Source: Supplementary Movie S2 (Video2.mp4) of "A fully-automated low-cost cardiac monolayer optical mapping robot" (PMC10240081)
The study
The authors build a robot that handles fluids, stimulates and optically maps cardiac cell monolayers in 35 mm dishes inside a 37°C incubator, and test it with drugs on neonatal rat ventricular myocytes (from 1–2-day-old Sprague-Dawley rats, cultured 3–4 days).

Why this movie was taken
It is a control recording, before drug or vehicle, of one column of four rat myocyte monolayers, imaged from below by four cameras at once. Cells are loaded with the calcium dye rhod-2AM (brighter when calcium rises). The false colours probably represent normalized fluorescence; no colour key is visible in the frames supplied. Each circle is one monolayer, labelled Camera 1 to 4. The black box with a pulse symbol, at the right of each circle, appears to mark the electrical stimulation site. Labels give pacing at 3 Hz, 300 frames per second and a 30 mm circle width. No clock is visible; playback speed relative to real time is not stated.

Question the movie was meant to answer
How does the calcium signal change over space and time in each paced monolayer, and how do the four simultaneously recorded dishes compare?

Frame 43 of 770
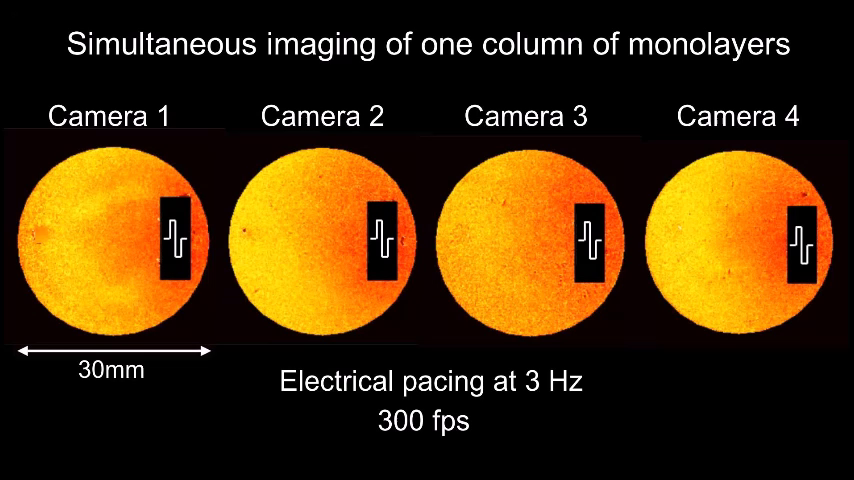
Each dish holds a sheet of neonatal rat ventricular myocytes that works as an electrical syncytium. In such sheets, a stimulus depolarises nearby cells and gap junctions pass the current on, so sodium channels fire in cell after cell. L-type channels then admit calcium, which triggers ryanodine receptors to release more from the sarcoplasmic reticulum. SERCA and the sodium-calcium exchanger clear it before the next beat. Rhod-2 reports this calcium transient, which follows the action potential and lasts longer. Pacing at 3 Hz leaves about 333 ms per cycle, so the recording tests whether each drug-free sheet conducts and recovers on every beat, and how alike the four are.

Calcium is already graded across the sheets, most clearly in dishes 2 and 4. If the palette runs dark to bright with calcium, as seems likely, myocytes beside the electrode have lower calcium while those on the far side remain high. That fits a wave that has already crossed, with the first cells activated now the first to recover. A reversed scale could instead mean a new upstroke, and one frame cannot show direction. Dish 1 has a less even boundary, and dish 3 a shallower gradient, perhaps reflecting a different phase, conduction speed or signal quality.

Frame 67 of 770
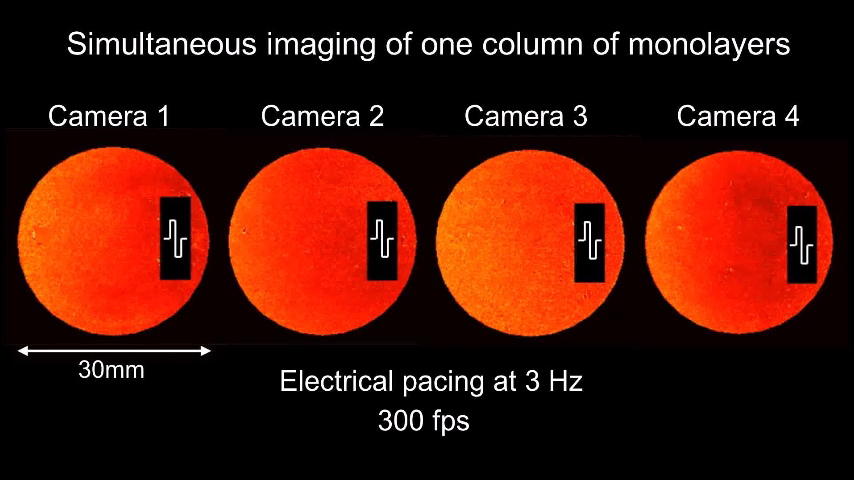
The myocytes are now clearing calcium from their cytosol, and the recovery runs through each sheet in the order the cells were probably activated. Rhod-2 signal falls first beside the electrode, and the low zone then broadens toward the far side, most plainly in dishes 2 and 4. This broad, gradual fade suits relaxation better than a new upstroke, which would normally cross as a steeper front, so the dark-is-low reading of the palette gains support.

SERCA is probably returning most of the calcium to the sarcoplasmic reticulum while the sodium-calcium exchanger expels the rest. Distal cells lag because the wave reached them later, though slower local reuptake could add to the delay.

All four dishes decline together, but unequally: dish 4 falls lowest near its electrode, dish 1 keeps a higher far side, and dish 3 falls least. Since the signal is probably normalized, dish 3 may have a noisier or smaller transient rather than higher calcium.

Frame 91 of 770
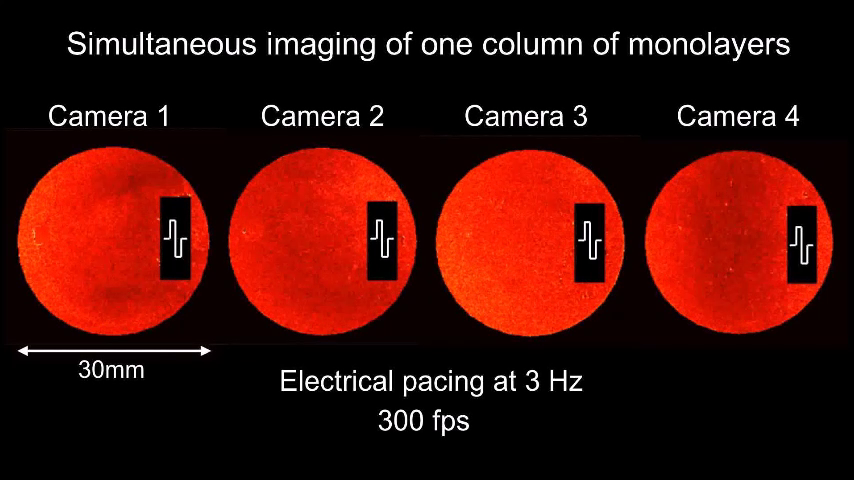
The myocytes are nearing the end of their calcium transient, and in dishes 2, 3 and 4 distal cells are catching up with those that recovered first, so those gradients flatten. In dishes 2 and 4 the fall is already slowing, as expected when SERCA and the sodium-calcium exchanger run short of cytosolic calcium to remove. Dishes 1 and 3 keep falling at a steadier rate, and dish 1 keeps its gradient because its far rim stays higher. The late distal recovery fits delayed activation, though some slower reuptake is possible too.

In dish 4 the lowest calcium no longer lies beside the electrode but in a band across mid-sheet. Near-electrode cells stopped falling earlier, at a higher signal level, while mid-sheet cells went on to a lower one, so this looks like different local floors rather than a trough travelling outward. The signal around the electrode in dishes 2 and 4 also creeps up slightly, far too slowly and weakly for an upstroke. Filtering, or movement as the cells relax, could produce that; contraction does distort optical recordings of such cultures in other work (PMC5431527).

Dish 1's flanks, brighter than its midline at frame 43, are now its lowest patches, so calcium signal there has swung further. Dish 3 remains the least reduced.

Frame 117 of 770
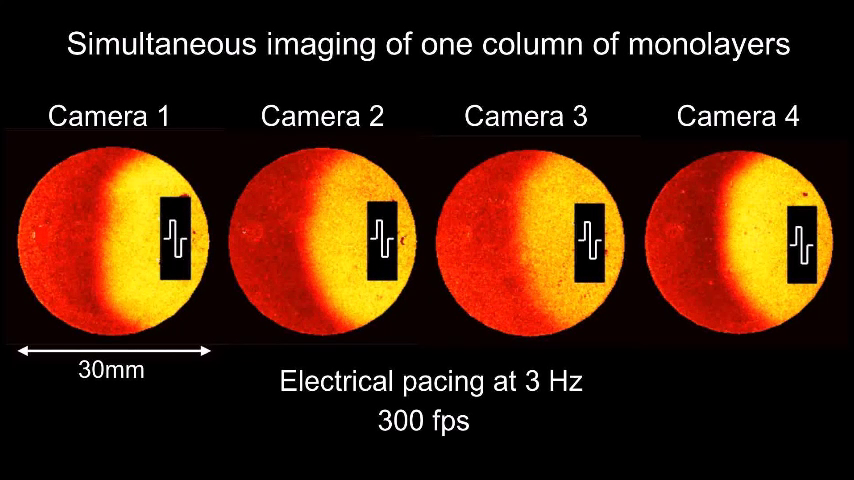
A new paced beat has captured all four sheets. After a brief quiet, low-calcium phase, myocytes beside each electrode abruptly raise calcium, and a steep, continuous front sweeps just past mid-sheet. Its origin and direction confirm that brighter means more calcium and that the earlier gradients were recovery behind a previous wave.

The front probably follows the action potential as gap-junctional current brings successive cells to sodium-channel threshold, each then triggering its own sarcoplasmic reticulum release. Calcium itself would diffuse far too slowly. Cells behind the front stay high because the transient outlasts the wave's local passage. The front broadens and flattens as it spreads, so each activated cell has fewer resting neighbours to drive.

Dish 1 fires first, about 1 to 3 frames ahead of the others, yet by mid-sheet the four fronts are within a frame of each other. Dish 1 has therefore lost its lead and probably conducts more slowly from the start, while dish 3 starts last and catches up, so its weaker contrast does not mean slow conduction. The wave crosses dish 1's low patches unbroken, so they were excitable.

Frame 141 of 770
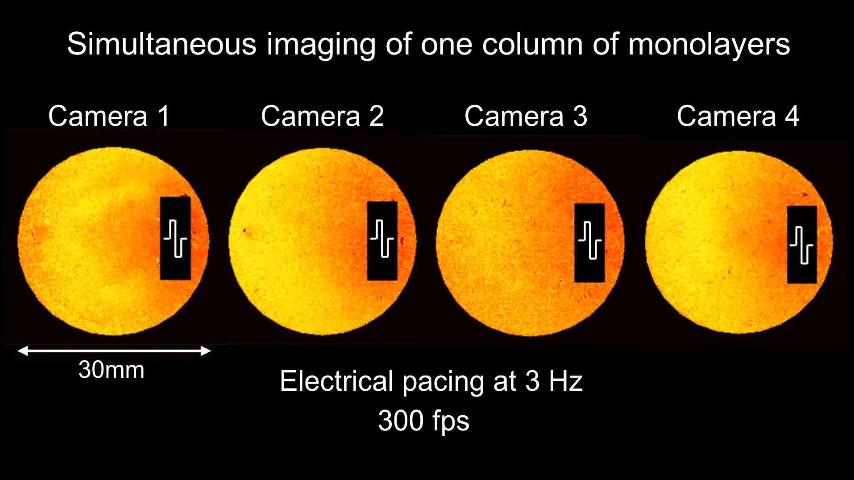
The wave completes its crossing, and every sheet captures the beat from edge to edge without block or re-entry. Because the first-activated myocytes still hold raised calcium when the last ones fire, the whole sheet is briefly high together. Recovery has now begun beside each electrode while distal cells remain near peak, recreating the frame 43 gradient and directly confirming that it trails an activation wave.

Dishes 2 and 4 keep crisp fronts and are fully activated by about frame 131. Dish 3 finishes within a frame or two of them, so its weak contrast does not reflect slow conduction. Dish 1 led early but finishes last, near frame 136: its front blurs distally and leaves a low sliver at the far edge until then. Poorer coupling, lower excitability or sparser cells could explain this.

If each movie frame is one camera frame, the fronts in dishes 2, 3 and 4 cross the distal half at roughly 24 to 26 cm/s and dish 1's at about 21 cm/s. Monolayers of these cells averaged about 24 cm/s in another laboratory (PMC3596330).

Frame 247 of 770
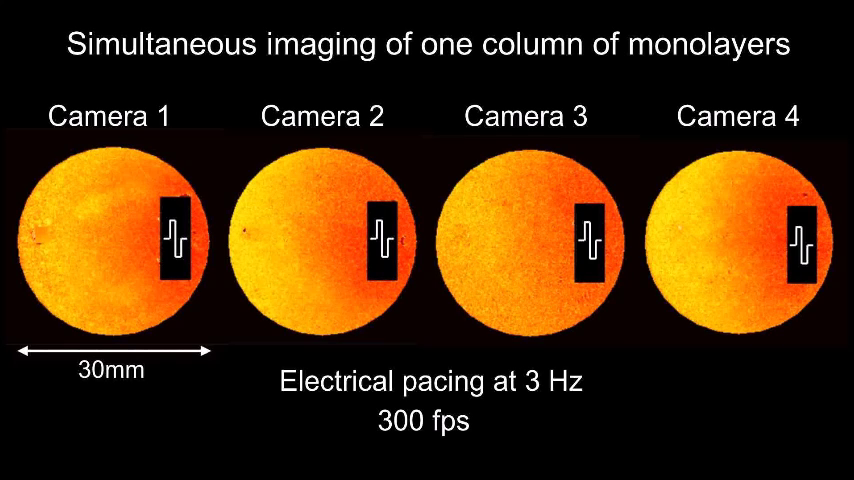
The four sheets have completed one more full beat and returned to almost the same state, so pacing and response still run one-to-one. Myocytes cleared their calcium, rested at a low level, then fired again from beside the electrode, and the wave reached the far edge everywhere. Frame 247 shows slightly deeper recovery than frame 141, as expected about six frames beyond one 100-frame cycle. That match to 3 Hz supports one movie frame per camera frame. Dish 4's front crosses the sheet at about 24 cm/s, the same as in the previous beat.

Sarcoplasmic reticulum stores probably refill enough in each interval, since neither the extent of the rise nor the pattern of recovery alternates between these two beats.

Local differences recur too: dish 1's blurred, late distal front, its low patches, and dish 3's weak contrast. Such repeatability suggests fixed features of cells or recording rather than chance. Dish 4 again ends its quiet phase lowest across mid-sheet, where the signal also peaks highest, while near-electrode cells peak lower and level off higher. That fits a larger signal swing at mid-sheet, from calcium release, dye loading or image processing, rather than a travelling trough.

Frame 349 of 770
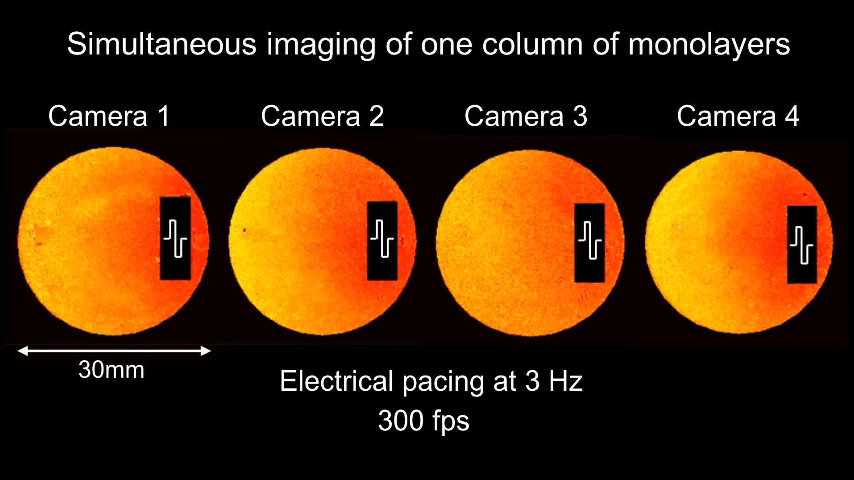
The four sheets have carried a third paced beat, again capturing one-to-one from electrode to far edge, with no sign of alternans, block or fatigue. The myocytes emptied their cytosol of calcium, rested low, then fired in a front that reached mid-sheet within about a frame in all four dishes. Frame 349 shows recovery only slightly deeper than frame 247, as expected about two frames beyond one 100-frame cycle.

Activation crosses a sheet in roughly 0.1 s, while local calcium rises in about 20 ms, stays above half-height for 0.12 to 0.14 s and has mostly fallen by about 0.2 s. At 20 to 25 cm/s, the zone above half-height would span about 3 cm, as wide as the dish, which explains why each sheet is briefly high throughout.

Dish 1's far edge again activates last. Because its cells fire first beside the electrode, arriving at mid-sheet level with the others already means slower travel, so the delay builds up across the whole sheet rather than only distally. Dish 4's trough again lies at mid-sheet through the late quiet phase, as expected if that region simply settles to a lower signal floor.

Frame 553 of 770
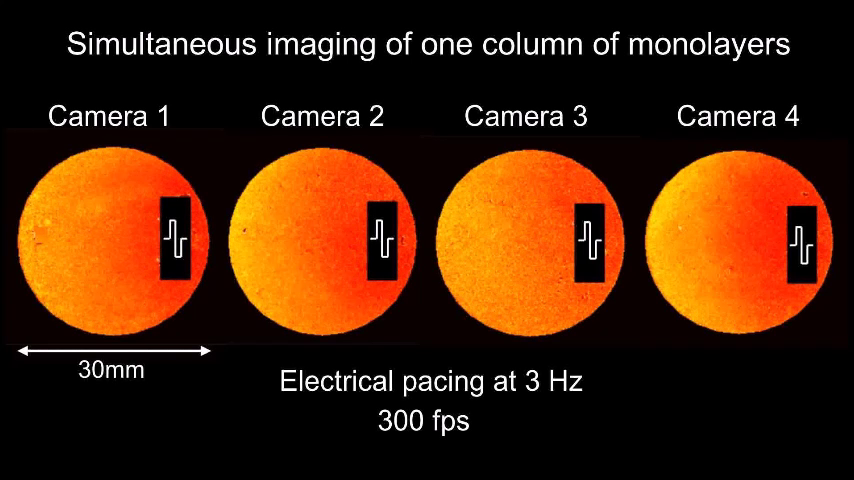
The monolayers are still following the pacing beat for beat. Frame 553 falls about four frames past two 100-frame cycles, and recovery beside the electrodes is slightly deeper than at frame 349, as that offset predicts. In the latest beat, rhod-2 fell to a low level, then rose from the electrode and swept the whole sheet in each dish. Alternans would separate neighbouring beats, but the intervening one, around frame 455, shows the same peak and a similar recovery. Myocytes therefore probably refill their sarcoplasmic reticulum enough each time.

Dish 1's cells again fire first, on both sides of the electrode while dishes 2 and 3 light mainly behind theirs, yet by mid-sheet dish 4's front is slightly ahead. From the electrode to mid-sheet dish 1 travels at about 19 cm/s and dish 4 at about 25, so its slowness includes the proximal half. Weaker coupling or excitability could explain this, while a larger captured area could explain its early start. The electrode markers hide part of each origin, so the comparison of starting areas is approximate.

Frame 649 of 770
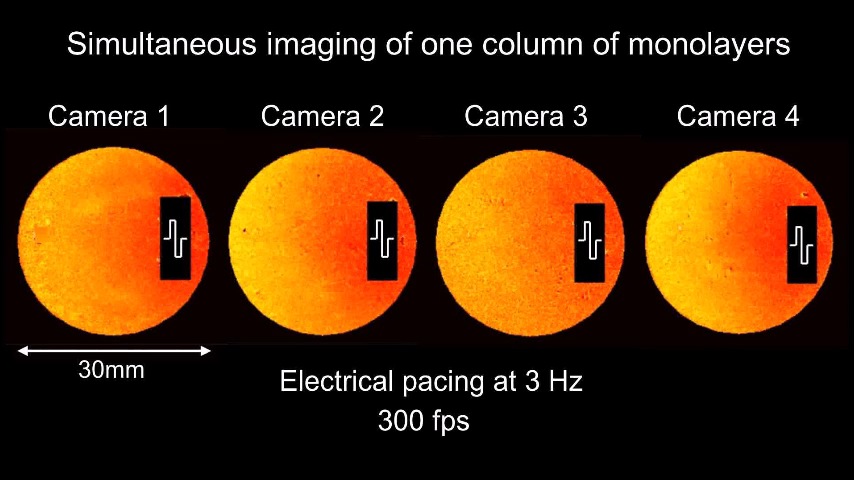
The sheets have taken one more beat, and their recovery state is essentially unchanged. This frame comes about four frames short of a full 100-frame cycle after frame 553, and cells beside the electrodes are indeed slightly less recovered, most visibly in dish 4. The myocytes emptied, rested and refired in continuous fronts, so excitability, coupling and calcium cycling appear stable over these drug-free beats.

Dish 1 again loses its early lead, falling just behind dishes 2 and 4 by mid-sheet, and its far edge fills last. Its front is flatter than the crescent in dish 2, which fits a broader captured area, though an uneven conduction path could also flatten it.

Dish 1's midline starts to lose rhod-2 signal while cells on either side stay brighter, yet in the preceding quiet phase those flanks were the lowest patches. The flanks peak higher, bottom lower and decline slightly later than the midline on each beat, which means larger calcium-signal swings rather than faster clearance. Real differences in calcium release or uneven dye signal could cause that.

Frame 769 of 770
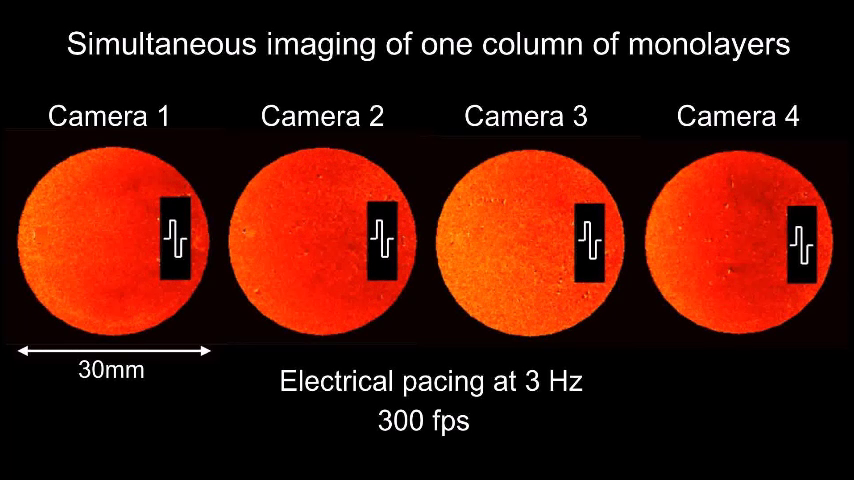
The movie ends with the myocytes partway through clearing the calcium of one more captured beat, with no dropped beats, block or alternans. After the quiet phase near frame 689, rhod-2 jumps beside every electrode, and by frame 729 the wave has nearly reached the far edge. Each cell's calcium rises within about 20 ms, whereas the fall from the peak to the present state takes about 40 frames, roughly 130 ms: release is fast and pumping slow. Recovery matches frame 669, one cycle earlier, so timing hardly drifts.

This beat shows dish 1's slowness most directly. Its captured zone starts largest, yet it leaves the widest unactivated rim. From frame 709 to 729 its front covers about 13 to 14 mm and the others' about 16 to 17 mm, roughly 20 versus 24 to 26 cm/s. Weaker coupling or excitability is likely, though a single control recording cannot say which.

Recovery differs too: at this frame dishes 2 and 4 have about a fifth of their calcium swing left to clear, dishes 1 and 3 about a third. Before drug, therefore, the sheets share rhythm but not identical conduction or calcium decline, making each dish its own best baseline.

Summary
Each dish is a gap-junction-coupled sheet of ventricular myocytes. From other work, a stimulus launches an action potential from cell to cell; each cell admits calcium, releases more from its sarcoplasmic reticulum, then clears it mainly through SERCA and the sodium-calcium exchanger (PMC7052815). Here rhod-2 rises beside every electrode, crosses the sheet in roughly 0.1 s and falls over roughly 0.2 s. The movie opens mid-recovery (frame 43), is near its lowest calcium by frame 91, and shows a new wave by frame 117.

All four dishes fire seven times. Along the kymograph line in dish 4 the upstrokes come near frames 119, 219, 319, 418, 518, 618 and 718, about 100 frames or 333 ms apart if each movie frame is one camera frame, matching 3 Hz. Within each dish, peak, half-duration and conduction speed are nearly the same on every beat, so every stimulus captured without visible alternans. Sarcoplasmic reticulum stores therefore probably refill each cycle. The movie ends during recovery (frame 769).

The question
The movie answers this clearly for timing and spread, partly for the comparison. In every dish calcium rises from the electrode outward (frames 117–141), and early-activated cells recover first, leaving a gradient (frames 43, 247, 553) that flattens by frame 91 in dishes 2, 3 and 4. All four sheets share one rhythm, without block or re-entry. Dish 1 conducts more slowly across its whole width, roughly 20 versus 24–26 cm/s (frames 709–729), and fills its far edge last. Dishes 2 and 4 have the clearest gradients and recover soonest. Dish 3 shows the weakest contrast, normal conduction and a slower decline. Probable normalization and the missing colour key prevent comparing absolute calcium.

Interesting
Dish 1 fires a broad area around its electrode first, yet conducts more slowly from the electrode onward on every beat. Stronger effective stimulation combined with weaker coupling or excitability could explain this. I am confident of the slower conduction, unsure of its cause. Voltage mapping at several stimulus strengths, then connexin-43 and sodium-channel staining of the same sheet, could separate these.

Dishes 1 and 3 clear calcium more slowly than dishes 2 and 4: about 210–225 versus 180 ms from upstroke to 80% recovery, with signal still falling when the next beat arrives. Slower SERCA or a longer action potential could do this. I am moderately sure, since the colour scale may distort the tail. Simultaneous voltage and raw calcium imaging, with partial SERCA inhibition, would test this.

Dish 1's flanks stay bright longer than its midline, then become its lowest patches (frames 91, 649–699). Their signal swings further in both directions. Larger calcium release or uneven dye signal could do this; I am unsure which. Ratiometric calcium imaging, caffeine release of stores, and cell-density staining of those patches would help.

